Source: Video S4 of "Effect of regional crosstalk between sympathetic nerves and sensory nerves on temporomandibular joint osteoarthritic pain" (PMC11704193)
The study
The authors induce jaw-joint osteoarthritis in mice with a dental appliance, manipulate sympathetic signalling, and measure pain and innervation. In culture, they test whether norepinephrine (NE), a sympathetic transmitter, acts on sensory neurons, alone or combined with other pain-related substances.

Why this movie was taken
It is one of four live-cell calcium imaging movies of cultured trigeminal ganglion neurons (TGN): TGN alone, with NE, with prostaglandin E2 (PGE2), and with NE plus PGE2. This is the NE plus PGE2 group. The cells come from newborn Sprague-Dawley rats. Green is the calcium signal; the main text does not name the indicator, but brighter green is taken as higher intracellular calcium. Single panel, 512 by 512 pixels, 100 frames of which about 32 are distinct. No clock, scale bar or label is visible in the first and last frames; the frame interval and the moment of drug addition are not given in the main text.

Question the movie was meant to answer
Does the calcium signal in these cells change over the recording with NE and PGE2 together, and if so in which cells, when and how?

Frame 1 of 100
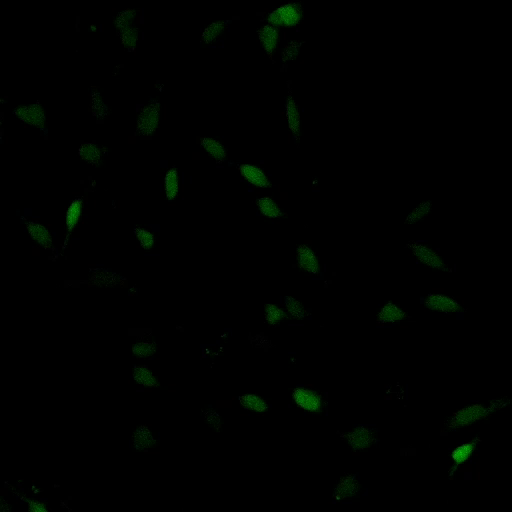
These are dissociated trigeminal ganglion cells from newborn rats, a culture of the sensory neurons that serve the face and jaw joint. Spindle-shaped and oval cells lie mostly apart, some with short tapering processes. Such cultures usually also contain satellite glia, Schwann cells and fibroblasts, and with no neuronal marker here, some of these slender cells may not be neurons.

At rest, cells keep cytosolic calcium near 100 nM by pumping it out or into the ER; it rises when membrane channels open or the ER releases its stores. In other work, NE can trigger store release through α1 receptors (Gq, IP3), while β receptors raise cAMP. PGE2 acts through EP receptors, and its cAMP/PKA signalling sensitises TRPV1 and sodium channels in nociceptors. The experiment asks whether the two together raise calcium, and in which cells.

Most cells now give a dim signal, consistent with low resting calcium, while a few, such as the bipolar cell near the lower right and one in the upper cluster, are several-fold brighter. These may hold more calcium, or simply more indicator or thickness; one frame cannot separate these. Whether drug is already present is unknown, so each cell's own starting level is the useful reference.

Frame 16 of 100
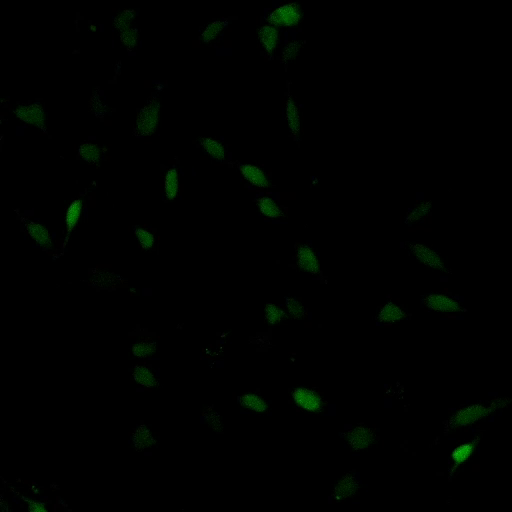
The cells are holding calcium steady: leak into the cytosol is evidently matched by pumping out of the cell and into the ER, because none of them brightens or fades beyond frame-to-frame flicker. The bright bipolar cell near the lower right and the bright cell in the upper cluster keep their lead over dim neighbours. They were therefore not caught at the peak of a brief transient, which would have decayed if this interval spans more than a few seconds. Stable differences in indicator loading, cell thickness or resting calcium are likelier.

Store release through α1 receptors, if it were under way, would usually appear as a rapid rise in individual cells, and none is visible. Probably this is baseline before NE and PGE2 arrive, but drug already present without a calcium response would look the same. cAMP signalling could also proceed without changing this signal.

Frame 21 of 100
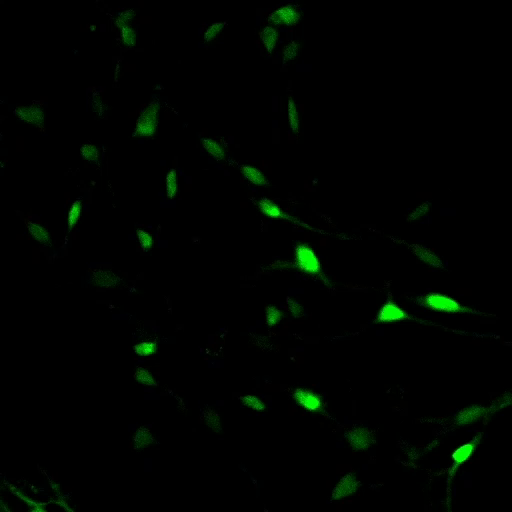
A subset of cells is now raising cytosolic calcium steeply. The triangular and spindle-shaped cells at centre right and the cell beside them toward the centre brighten about sixfold, and the already bright bipolar cell at least doubles. Their long processes, too dim to see before, now show up because calcium has risen in them too; they have not grown between two exposures. The large oval cell at lower centre and the cell whose process runs rightward are caught part-way: one end of the soma is about 1.6 and 2.3 times brighter than the other, although both were even at rest, so calcium probably starts at that end and spreads.

Most other cells brighten less, and their somata look about a quarter smaller. The NE and PGE2 movies show a similar narrowing at this moment and the untreated movie does not, so it probably marks fluid addition, through a focus shift or brief osmotic shrinkage. That could explain small rises but not sixfold ones. Store release through α1 or Gq-coupled EP1 receptors, or entry through sensitised channels, could; fluid flow alone is less likely, since few cells rise in the NE movie. Whether the quick cells differ in receptors or cell type cannot be told from one exposure.

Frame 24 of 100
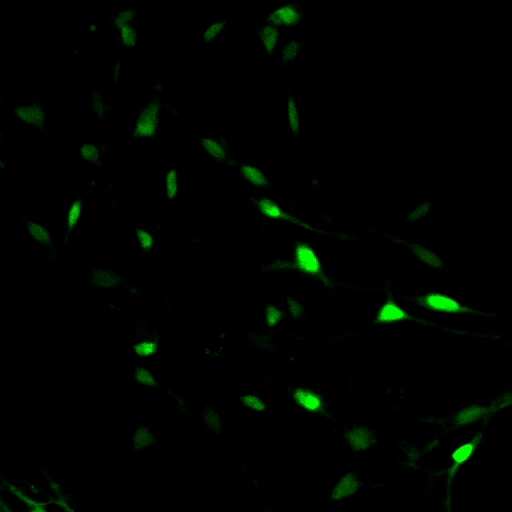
The cells cannot be followed through this interval, because this frame holds the same exposure as frame 21: the movie consists of about twenty separate exposures, each repeated for five frames. The triangular, spindle and bipolar cells therefore look as bright as before, and their dimmer neighbours as dim, because no new moment of the response has been recorded. Whether calcium has reached a plateau, with entry or release matched by pumps and mitochondrial uptake, or is still climbing toward a peak remains open.

The brightest somata are close to the detector's ceiling and could hide a further rise, so their dimmer processes will be the better guide at the next exposure. In the large oval cell at lower centre and the cell with the rightward process, one end of the soma is still brighter, but this is the same snapshot. It neither supports nor weakens the idea that calcium rises there first.

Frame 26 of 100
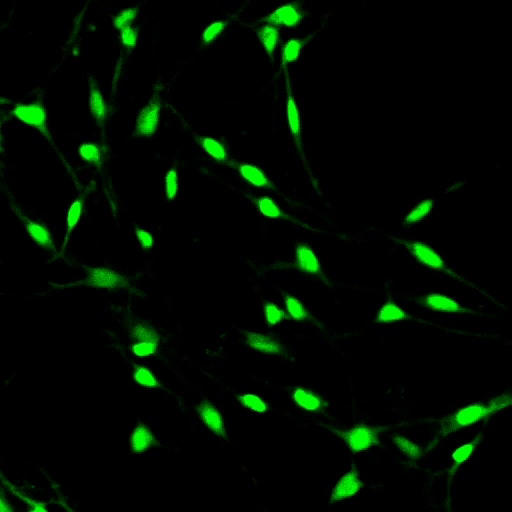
The remaining cells now raise cytosolic calcium almost together, within a single step between exposures, so that every soma that can be followed is well above its starting level. The paired cells at centre, the star-shaped cell at lower right and the many left-hand cells brighten severalfold, and calcium-filled processes become visible. The early triangular, spindle and bipolar cells do not rise again; their processes are level or slightly dimmer, so brighter illumination or refocusing cannot explain the wave. The large oval cell and the cell with the rightward process now look even, which fits calcium having spread from one end, although near-saturation would hide a remaining difference.

The cells that lagged were thus able to respond, only later. Late cells lie right beside early ones, so a simple drug front fits poorly. Latency probably reflects receptor number or store readiness, or early cells releasing ATP that recruits neighbours; cultures of this ganglion suggest neurons and glia signal both ways through ATP (PMC7148261). Such broad recruitment probably includes glia. With PGE2 alone most cells also rise, but one after another over about eight exposures, so NE may hasten recruitment; with one field per condition this is a guess.

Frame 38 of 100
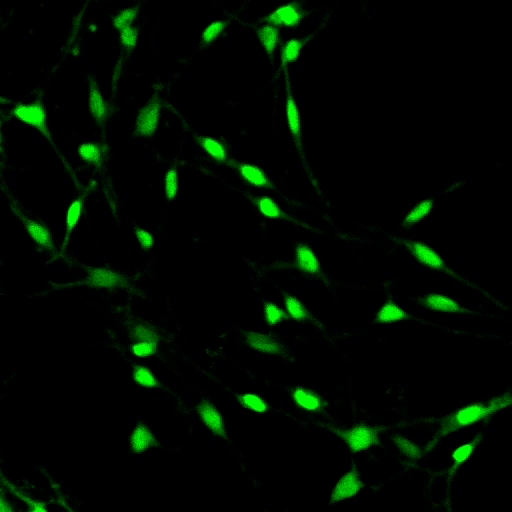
The cells are now beginning to clear calcium, steadily and only partly: removal outpaces entry or release. Plasma-membrane calcium pumps are the main route after excitation in trigeminal neurons (PMC3646678). Most somata have lost about a seventh of their signal over two exposures, including the later star-shaped cell; the early spindle cell and the later upper-left pair have lost about a quarter. All stay at least twice their starting level. No new cell joins, and none oscillates. The oval cell at lower centre and the bright bipolar cell change little, but their near-saturated somata could hide a fall.

This slow decline makes a brief store-release spike unlikely as the whole response. Continued calcium entry, perhaps store-operated or through sensitised channels, or slow mitochondrial calcium return probably holds the level up. Early responders do not recover before late ones: both groups include fast and slow cells, so the onset delay is short relative to decay. Photobleaching may contribute, but the untreated culture fades only about 2% per exposure against roughly 7% here, so if imaging was the same, bleaching explains the smaller part.

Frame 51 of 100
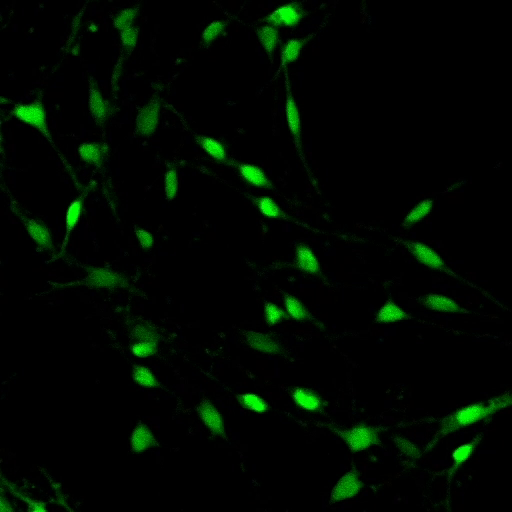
The cells go on clearing calcium at a steady pace: removal exceeds entry or release, and nothing restarts the response. A typical cell has lost a quarter of its signal since frame 38; the upper-left pair, the small isolated cells left of centre and the early spindle cell have lost about a third. No cell oscillates, rises again or returns to baseline, and all are still about twice their starting level or more. The bipolar cell and the brightest upper-cluster cell change less, perhaps because near-saturation hides their fall. The large oval cell at lower centre dims evenly along its length, so the uneven brightness at its onset was not a fixed feature of the soma.

Early and late responders decline over the same range, so they probably share a persistent calcium source, with NE and PGE2 perhaps still present, while differences in clearance spread the rates. Processes fade a little less than somata. Faint specks around the cells, rare before the response, are now numerous; they could be beads or cross-sections of fine calcium-filled processes, or small blebs. The sharpness of the cells has not changed, so a focus shift is unlikely to explain the fall.

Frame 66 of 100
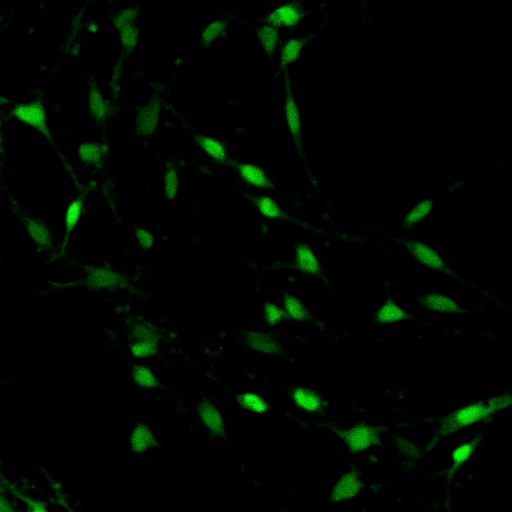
The cells continue the same clearance: pumps and exchangers still outpace calcium entry or release, and no cell fires a new transient, oscillates or reaches its starting level. A typical cell loses a further fifth of its signal. The row of three somata above centre and the early spindle cell follow this pace, while the small isolated cells to their left fall faster, the rod-shaped one to about 1.4 times its start. The brightest upper-cluster cell now dims by a fifth too, and the bipolar cell by less than a tenth, which supports the idea that near-saturation had hidden part of their fall.

Fine processes, such as the tail of the slender cell below the upper cluster, fade with their somata, as expected if calcium is falling throughout each cell. The shared decline fits a waning calcium source, perhaps as receptors desensitise, but bleaching or indicator leak would also dim every cell. The steady baseline and the slow fade of the untreated culture, about 2% per exposure against 6 to 7% here, argue that bleaching is the smaller part, although calcium-bound indicator may bleach faster.

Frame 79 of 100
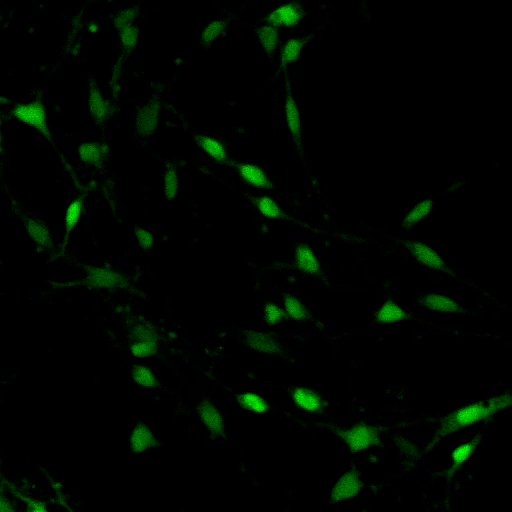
The cells keep clearing calcium at an unchanged pace: about 6 to 7% of the remaining signal is lost per exposure, so the response is not settling onto a plateau. A typical cell has lost about a seventh since frame 66. The small isolated cells left of centre and the slender cell with its tail lose more, the bipolar cell and the oval cell at lower centre less than a tenth. No cell fires again or oscillates. The rod-shaped isolated cell is now within about a fifth of its starting level, while most others remain about three times above theirs, so recovery is uneven.

A fall this much faster than the fade of the untreated culture is probably mostly calcium returning toward rest, with removal outpacing a weakening source. The somata keep their outlines without visible swelling or abrupt signal loss, which argues against gross membrane rupture. Subtler changes are present: specks surround the cells, some left-hand processes look beaded, and a dark, rounded notch lies in the neck of the large lower-right cell. Calcium stress, vacuoles or crossing structures could each explain these.

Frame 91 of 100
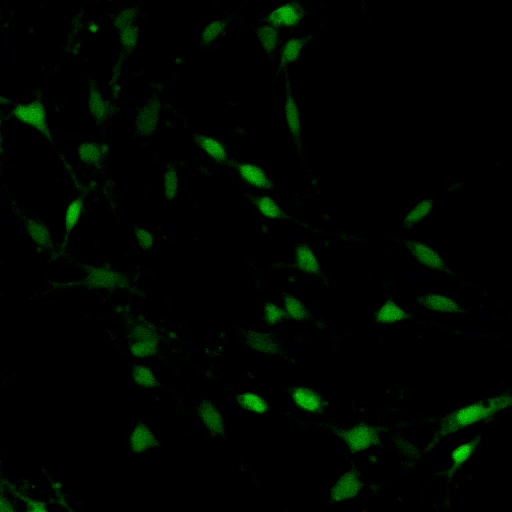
The cells differ in how far they have recovered. Most still hold calcium about two to three times above start, while the rod-shaped isolated cell left of centre is back at its starting level and its small neighbour and one upper-cluster cell are close to theirs. A typical cell loses nearly a fifth over three exposures, but the range is wide: the triangular cell, the large lower-right cell and the oval cell at lower centre lose about a tenth, the quickest cells about a quarter. The faint process running right from the row of three somata and the tail of the slender cell fade with their somata. No cell fires again or oscillates.

Bleaching or indicator loss alone would dim cells more evenly, so the spread points to real differences in calcium clearance or remaining entry between cells. Early responders are not consistently ahead of late ones: the spindle cell is well down, the triangular cell stays high. The lingering elevation fits continued stimulation by NE and PGE2, but PGE2 alone also leaves most cells raised, so this movie cannot show that the two cooperate.

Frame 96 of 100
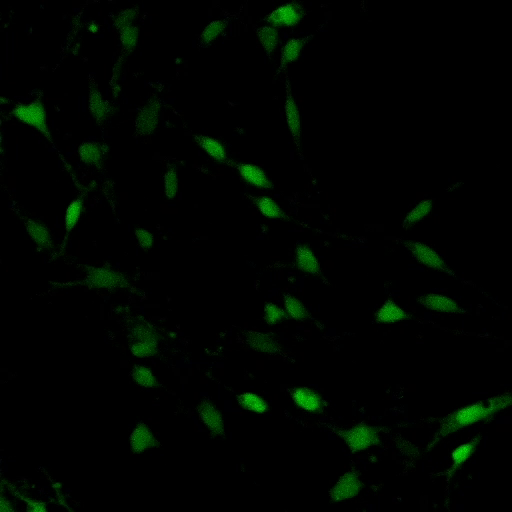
The cells end the movie at different stages of recovery. Most still hold calcium above start, typically about 2.4 times, and the star-shaped cell more than four times; the bipolar cell is about 1.4 times above its own high start. The rod-shaped isolated cell has dropped slightly below its starting level, and three others are within about 30% of theirs. Only one new exposure separates this from frame 91, and the fall continues at the same pace, about 6% in a typical cell and less in the spindle, triangular and oval cells. No cell fires again or oscillates.

Across the recording, then, a few cells responded first, the others followed at the next exposure, and all declined gradually, a minority to baseline. That is more like lasting calcium entry or slow clearance than a single brief store release, with bleaching a smaller contributor. In the large cell at lower right, the brighter part remains a smooth oval inside dimmer cytoplasm, probably the nucleus, where many calcium dyes look brighter. Without washout, a receptor blocker or calcium-free medium, the movie cannot show which pathway sustains the rise.

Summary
Cells in this trigeminal culture keep cytosolic calcium low by pumping it out or into the ER, so a rise means that entry or release has outpaced removal. The recording holds about twenty separate exposures, each repeated for five frames. Through frame 16 the cells held steady. At frame 21 four cells, including the spindle and triangular cells at centre right and the bipolar cell, were already at or near their peak; two more were caught with calcium high at one end of the soma, and most others had risen a little. By frame 26, the next exposure, all had followed, and calcium filled processes that had been too dim to see. Signal then fell by about 6 to 7% per exposure to the end, at rates that differed between cells but not consistently between early and late responders.

At the end a typical cell is about 2.4 times above start and the star-shaped cell more than four times. The bipolar cell (about 1.4 times) and the brightest upper-cluster cell (about 1.6 times) are partly recovered, and the small isolated cells left of centre are at or near their start. The untreated culture fades only about 2% per exposure, so bleaching is probably the smaller part of the fall. Real time is unknown.

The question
The movie answers largely yes. The calcium signal is steady for four exposures, rises steeply in a subset at frame 21 and in every cell that can be followed by frame 26, then declines gradually through frame 96. Recovery is incomplete in most cells and complete or nearly so in a few. No cell visibly oscillates, although the sparse exposures could hide fast events.

The moment of addition is unmarked, but somata narrow briefly at frame 21 in all three treated movies and not in the untreated one, so fluid was probably added just before. Flow alone is an unlikely cause: untreated cells do not rise together, and with NE alone only about one cell in ten rises by half or more. PGE2 alone raises most cells, but one after another, with the field peaking near frames 51 to 60. The combination therefore looks faster and more synchronous than either drug alone, in one field each. Near-saturated somata hide peak sizes, and entry cannot be told from release; that needs receptor blockers, calcium-free medium and repeated fields.

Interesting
1. Early and late cells lie side by side, only one exposure apart, and afterwards decay over the same range. Receptor number or ATP passed between cells could set the delay; cultures suggest two-way ATP signalling between neurons and glia (PMC7148261). The order is clear; the cause is a guess. Faster imaging with apyrase or P2 blockers, plus α1 and EP antagonists, would test it.

2. Many responders are slender and bipolar, as Schwann cells often are, and satellite glia can become spindle-shaped in culture (PMC8946888), so glia may carry part of the response. I am moderately confident that the culture is mixed. Staining the same field for βIII-tubulin, S100 and a fibroblast marker, with a KCl pulse to identify excitable neurons, would test it.

3. Specks around the cells are rare before the response, numerous by frame 26 and most abundant between about frames 41 and 75. Some left-hand processes become beaded, and a notch in the neck of the large lower-right cell looks rounder by frame 51. Fewer specks appear with PGE2 alone, and no increase is seen in the NE or untreated movies. Calcium stress, vacuoles, or fine processes made visible by raised calcium could explain it; confidence is low. Transmitted-light imaging, a membrane dye and a viability dye would help.

